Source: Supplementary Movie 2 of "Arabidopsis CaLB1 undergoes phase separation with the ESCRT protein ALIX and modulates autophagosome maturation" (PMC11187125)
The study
The authors look for partners of ALIX, an ESCRT-associated protein, in Arabidopsis. They pick out CaLB1, a calcium-dependent lipid-binding protein, and ask where it is in the cell and whether it has a role in autophagy under salt stress.

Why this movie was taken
It is one of a set of live time series following CaLB1 and an autophagosome marker together. Living 5-day-old seedlings carry CaLB1-GFP under its own promoter (presumably the green channel) and mRFP-ATG8a under the UBQ10 promoter (presumably magenta), which marks autophagic membranes; white would be overlap. Seedlings were kept in 150 mM NaCl for 2 h before confocal imaging. The movie is a single small cropped field (43 by 46 pixels), 35 frames, stated interval 2.21 s, so about 75 s if every frame is kept. No clock or scale bar is visible in the two frames seen. The tissue is not stated for this movie; the paper's similar imaging is of root epidermis.

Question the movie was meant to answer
Where is the CaLB1-GFP signal relative to the mRFP-ATG8a signal, and does this relation stay the same or change over time?

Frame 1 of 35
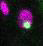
In these salt-stressed seedling cells, probably root epidermis, mRFP-ATG8a is concentrated in two bodies rather than spread evenly through the cytosol, as expected if autophagy is running. In Arabidopsis roots salt raises autophagy within about 30 min, after which it settles to a new level, and a few ATG8a bodies also occur without stress [PMC5572379]. A phagophore, a cup of membrane fed with lipid from the ER and other sources, grows around cytoplasm, closes into a double-membraned autophagosome and delivers its cargo to the vacuole. ATG8 is joined to phosphatidylethanolamine in that membrane, so it marks both growing and closed stages. CaLB1 binds lipids when calcium is present, so it could be drawn to such membranes. The known calcium rise on adding salt lasts only about 2 min [PMC6206402], however, and nothing here reports calcium after 2 h. CaLB1's partner ALIX links it to ESCRT, which remodels and seals membranes.

Here CaLB1-GFP forms one compact spot within one end of the larger ATG8a body. ATG8a signal runs through most of the spot, at roughly 60% of its level in the body, so the two labels truly overlap at this resolution. CaLB1 occupies a local patch or a small compartment pressed into that end, not the whole ATG8a membrane. The second ATG8a body has no evident CaLB1. Whether this is attachment or a chance encounter depends on whether the pair stays together.

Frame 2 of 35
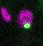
The two ATG8a bodies are moving independently. In about 2 s the one without CaLB1 travels roughly half its own length, nearly along its long axis and slightly toward its neighbour, while the larger body and its CaLB1 spot barely move. Drift of the whole seedling would have shifted both. In plant cells, organelles are commonly carried by actin-myosin transport and cytoplasmic streaming, so the smaller body is probably being moved this way. The larger one may be tethered, for example to the ER, or simply lie in quieter cytoplasm.

CaLB1 remains a compact patch within the same end of the larger body. ATG8a still reaches well into the spot, strongest on the side facing the body and falling outward, and the moving body has gained no visible CaLB1. This slightly favours a stable association over a passing encounter. It is still a weak test, because two unconnected structures resting side by side would look the same; shared movement would be stronger evidence.

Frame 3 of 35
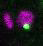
The smaller ATG8a body is being carried steadily in one direction. It advances again by about half its length, nearly along its long axis, much as in the previous interval. Two similar steps on the same heading suggest directed transport rather than random jostling, probably by myosin along actin or in a narrow strand of streaming cytoplasm. Its elongated form along the path could reflect drag or confinement in such a strand, or blur from moving during the scan.

The larger body stays put as its neighbour draws alongside, so whatever flow or track carries one does not carry the other. CaLB1 keeps its compact patch at the same end of this body, with a shift too small to count as movement, and ATG8a still overlaps the spot at about half its level in the body. The moving body shows no CaLB1. The association has thus lasted about 4 s, but the stationary pair has not yet been tested by shared motion.

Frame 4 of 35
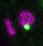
The smaller ATG8a body is still being transported past its neighbour: a third step of about half its length, on the same heading, now brings its leading end beyond the level of the CaLB1 spot. The near-constant pace strengthens the case for directed carriage by myosin or a streaming strand. It looks more slender, which could mean stretching along its path, rotation or a change of focus. It passes the CaLB1 site across a clear gap and acquires no visible CaLB1, so nearness alone does not lead to sharing of the protein here.

The larger body holds its place and has a rounder outline with a slightly dimmer middle. That would suit a closed autophagosome or a cup seen end-on, but one noisy frame cannot establish a ring. CaLB1 stays compact at the same pole and is overlapped by ATG8a as strongly as at the start. The fainter ATG8a beside the spot has dimmed to about half, which could mean that flank has tipped out of the focal plane or that it was a separate structure.

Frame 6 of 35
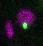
The smaller ATG8a body has lost most of its speed: over about 4 s it advances only about a fifth of its length while swinging so that its long axis lines up more directly with its path. Myosin-driven organelles in plant cells commonly alternate runs and pauses, so it may have let go of its track, met an obstacle or left a streaming strand. It remains elongated while slow, which weakens scan blur as the cause of that shape. A tubular body or a cup seen from the side would fit better.

The larger body and its CaLB1 spot both shift slightly against the smaller body's heading, the spot about twice as far, so drift of the whole seedling does not explain it. This is the first hint of shared motion and favours attachment, though the step is small and one local flow could carry both. CaLB1 stays at the same pole, with ATG8a still running through the spot at over half its level in the body. The dimmer middle is too grainy to tell a ring or cup from a filled body.

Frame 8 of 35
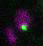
The smaller ATG8a body is moving again, which suggests that its slowdown was a pause and not a permanent loss of its track. It covers about a fifth of its length in each 2 s interval, roughly half its earlier pace, along the same heading and now nears the edge of the field. Such stop-and-go travel fits myosin-driven transport along actin, although uneven streaming could produce it too. It still carries no visible CaLB1.

The larger body has begun to move as well. It slides sideways, toward the side on which its neighbour passed, by about a fifth of its width, and the CaLB1 spot moves with it only partly. The body is therefore not rigidly held, and CaLB1 may slip along its surface or pivot about it. CaLB1 stays at the same pole, with ATG8a overlap a little weaker than before and faint ATG8a again flanking it. Both ATG8a bodies have lost about half their initial brightness together, so bleaching or focus is likelier than ATG8a loss from one membrane.

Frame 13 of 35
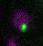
CaLB1 is rearranging on the border of the larger ATG8a body. Over about 9 s the spot shifts toward one flank, stretches along the border, becomes two-lobed and then resolves into two puncta with a narrow gap; about 2 s later there is a single elongated spot, back near the original pole. The compact spot was thus probably not one fixed domain. Two small CaLB1-bearing vesicles or membrane patches, usually too close to resolve, could separate and overlap again as they jiggle or the body rotates. True splitting and fusion, or two points on the rim of a tilting phagophore, are also possible but less well supported.

The ATG8a body keeps sliding sideways under the spot, so part of the shift to the flank is the body's own movement. Both puncta stay on the ATG8a border and are still overlapped by ATG8a at nearly half its level in the body, which drops to about a quarter in the final frame. The association has lasted about 27 s. Both ATG8a bodies fade, and on the way brighten together for one frame, which points to focus or bleaching rather than release from one of them. The smaller body creeps on, mostly out of the field, still without visible CaLB1.

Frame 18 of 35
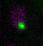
CaLB1 is losing its overlap with ATG8a. The ATG8a signal within the spot starts the interval at nearly half the body's level and by about 35 s is hardly more than the bleed-through expected from CaLB1-GFP alone. The body's own fading is not the whole cause, because the overlap falls faster than the body dims. CaLB1 has either come off the ATG8a-bearing membrane while staying next to it, or turned so that the two no longer lie over each other.

The second reading has some support. The spot's long axis swings from steep through upright to the opposite oblique, over about 7 s, as it becomes rounder, which fits two close vesicles or one short tubule pivoting beside the membrane. The spot is too small for this to be more than tentative. Meanwhile the body and the CaLB1 spot shift together, sideways and against the path of the smaller body, by similar amounts. This is the clearest shared movement so far, and it suggests that the pair is still linked, or at least carried by the same cytoplasm. CaLB1 hardly dims, so bleaching of mRFP or tilt of the body explains the weaker ATG8a better than defocus of both. The smaller body has left the field apart from a faint trace.

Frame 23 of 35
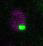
The ATG8a body and the CaLB1 spot shift back together, so the pair still moves as one while its labels no longer overlap. Both move toward the CaLB1 end by a small fraction of the body's width, the ATG8a somewhat more, and their spacing is not greater than at the start of the movie. This favours a link that does not need CaLB1 to lie within the ATG8a signal, such as a tethered neighbouring vesicle, although a common local flow would look the same.

The spot stays compact, ending slightly wider crosswise, and the earlier turning does not continue. ATG8a signal inside it stays near the level expected from bleed-through. Weak ATG8a extends down one flank, so ATG8a now borders CaLB1 on two sides. The body may be tilting or bending around the spot, perhaps as a curved phagophore, but the faint, blocky signal cannot establish a cup. ATG8a does not keep fading and recovers slightly, which argues against ongoing loss or bleaching alone and favours changing focus or tilt. CaLB1 has now bordered this body for about 49 s.

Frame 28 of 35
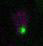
The CaLB1 structure is restless at the pole of the ATG8a body. It becomes two-lobed, compacts, shows two lobes again about 4 s later, then turns into a short upright oval and finally a smaller spot. Two close vesicles or patches that shift and overlap explain this better than repeated fission and fusion. ATG8a flickers up within the spot when it first becomes two-lobed and then falls back, so any renewed overlap is brief.

In the last 4 s CaLB1 moves outward from the body while the body's far edge follows only in part. The spacing between them begins to widen, by about a tenth of its starting value, yet weak ATG8a still reaches toward the spot. The body also slides back sideways, which returns CaLB1 to a position nearly in line with its long axis. The association, now about 60 s long, may be loosening, but separation is not shown.

Midway, ATG8a forms a hood with a flank beside CaLB1, which would suit a phagophore seen side-on; its fragmented signal cannot establish that. ATG8a then fades and narrows, and CaLB1 finally dims by about a fifth. The pair is probably drifting from the focal plane, with mRFP bleaching contributing; ATG8a release remains possible.

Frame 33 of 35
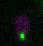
CaLB1 now resolves clearly into two puncta at the edge of the ATG8a body, the best support so far for two separate vesicles or membrane patches. The second appears dim beside the first and brightens over about 4 s while the first stays bright, so it more likely comes into focus than splits off, though new CaLB1 recruitment is possible. At their clearest they lie about half a body width apart. They then draw together, the first dims, and one elongated spot remains where the second, outer one lay. Overlap, fusion or loss of the first from focus would all fit.

Body and CaLB1 travel the same way, but CaLB1 goes farther, so the widening that began earlier continues: the spacing is now about a quarter greater than at the start. Part of this is the switch to the outer punctum. ATG8a brightens for a moment and broadens, with a dim middle suggestive of a ring or cup in one frame, although its late straight edges come from compression. That return of signal argues against simple ATG8a release. ATG8a within the puncta is raised at most briefly. CaLB1 has stayed beside this body for about 71 s but now lies at its outer edge rather than within its end, as a partly detached neighbour would.

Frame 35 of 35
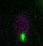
CaLB1 ends just outside the ATG8a body, next to it but no longer within it. Over the last 4 s it forms one spot, longer along the axis leading away from ATG8a, and creeps slightly outward; two puncta do not reappear. Its distance from the body's centre is now about a third greater than at the start, and ATG8a inside the spot is at or near the level expected from bleed-through. ATG8a, now about a fifth as bright as at the start, still reaches up to the spot, and no clear gap opens. Straight compression edges lie exactly at this border, so contact cannot be judged.

CaLB1 and ATG8a have therefore stayed neighbours for about 75 s and largely moved together, while going from overlap to side-by-side. This fits partial dissociation of a CaLB1-bearing vesicle or patch from an autophagic membrane that it remains close to. A body that tilts while mRFP bleaches could look similar. The other ATG8a body never visibly acquired CaLB1. The movie does not show lipid transfer, membrane sealing or delivery to the vacuole, and cannot establish what CaLB1 does there.

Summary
Plant cells under salt stress build ATG8a-bearing membranes that enclose cytoplasm for delivery to the vacuole. CaLB1, a calcium-dependent lipid binder, could act on such membranes. At 0 s, one of two ATG8a bodies carries a compact CaLB1 spot within one end. The other is carried past it in near-equal steps until about 7 s, slows by 11 s, resumes by 15 s and has left the field by about 35 s without visible CaLB1. This stop-and-go travel is probably actin-myosin transport or streaming.

The larger body slides sideways by about half its width between 11 and 40 s, then partly back and toward its CaLB1 end. CaLB1 follows overall, but shifts around the border and separates into two puncta at 24 s and again between 62 and 68 s. ATG8a within the CaLB1 spot is strong until about 24 s and close to bleed-through level by 35 s. From about 60 s the spacing widens, ending about a third greater than at the start. ATG8a fades to about a fifth, while CaLB1 loses about a sixth after the first 10 s. Membrane closure, lipid transfer and vacuolar delivery were not seen.

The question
CaLB1 starts within one end of an ATG8a body and ends beside it, so the relation changes. Overlap is real early on: ATG8a in the spot is about half to two thirds of its body level (frames 1 to 6), well above the bleed-through of CaLB1 puncta lying alone in the companion movies. It falls faster than the body dims and is almost gone by frame 17, with brief, weak returns near frames 24 and 30 to 31. The spacing hardly changes before frame 27, then grows to frame 35.

The authors title this movie dissociation of CaLB1 puncta from autophagic membranes. Lost overlap and wider spacing support that, but only in part: CaLB1 never travels clear of the body, and the two largely shift together, which suggests a link or shared flow. Tilt of the body and mRFP bleaching could account for some of the change. One pair, in one plane at this resolution, cannot distinguish a membrane domain from a touching vesicle.

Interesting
CaLB1 loses its overlap with ATG8a about 25 s before the spacing widens. It might leave the membrane first and stay tethered before moving off; my confidence is moderate in the order of the two changes and low in the cause. Fast volumetric imaging with bleaching controls would show whether tilt explains the first step.

CaLB1 sometimes resolves into two puncta. In a companion movie several CaLB1 puncta sit against one ATG8a body and one moves away, which favours separate small carriers over a fixed membrane domain. In Arabidopsis, the adaptor CFS1 bridges autophagosomes to multivesicular bodies bearing the ESCRT-I protein VPS23A [PMC9584626], so a docking endosome is another possibility, a guess here. Endosome, ER and ALIX markers, followed by correlative electron microscopy, could identify the puncta.

CaLB1 accompanies only one of two ATG8a bodies, even when the other passes nearby (frame 4). It may mark a particular stage or cargo type, but two bodies are a tiny sample. Counting many bodies alongside an early marker such as ATG5 and a vacuolar marker would test this.

ATG8a fades far more than CaLB1. Both ATG8a bodies halve together in the first 15 s and brighten together at about 22 s, so bleaching and focus are the likelier causes. ATG8a release cannot be excluded; a second ATG8 tag and reduced ATG4 activity, which normally removes ATG8 from lipid, would test it.

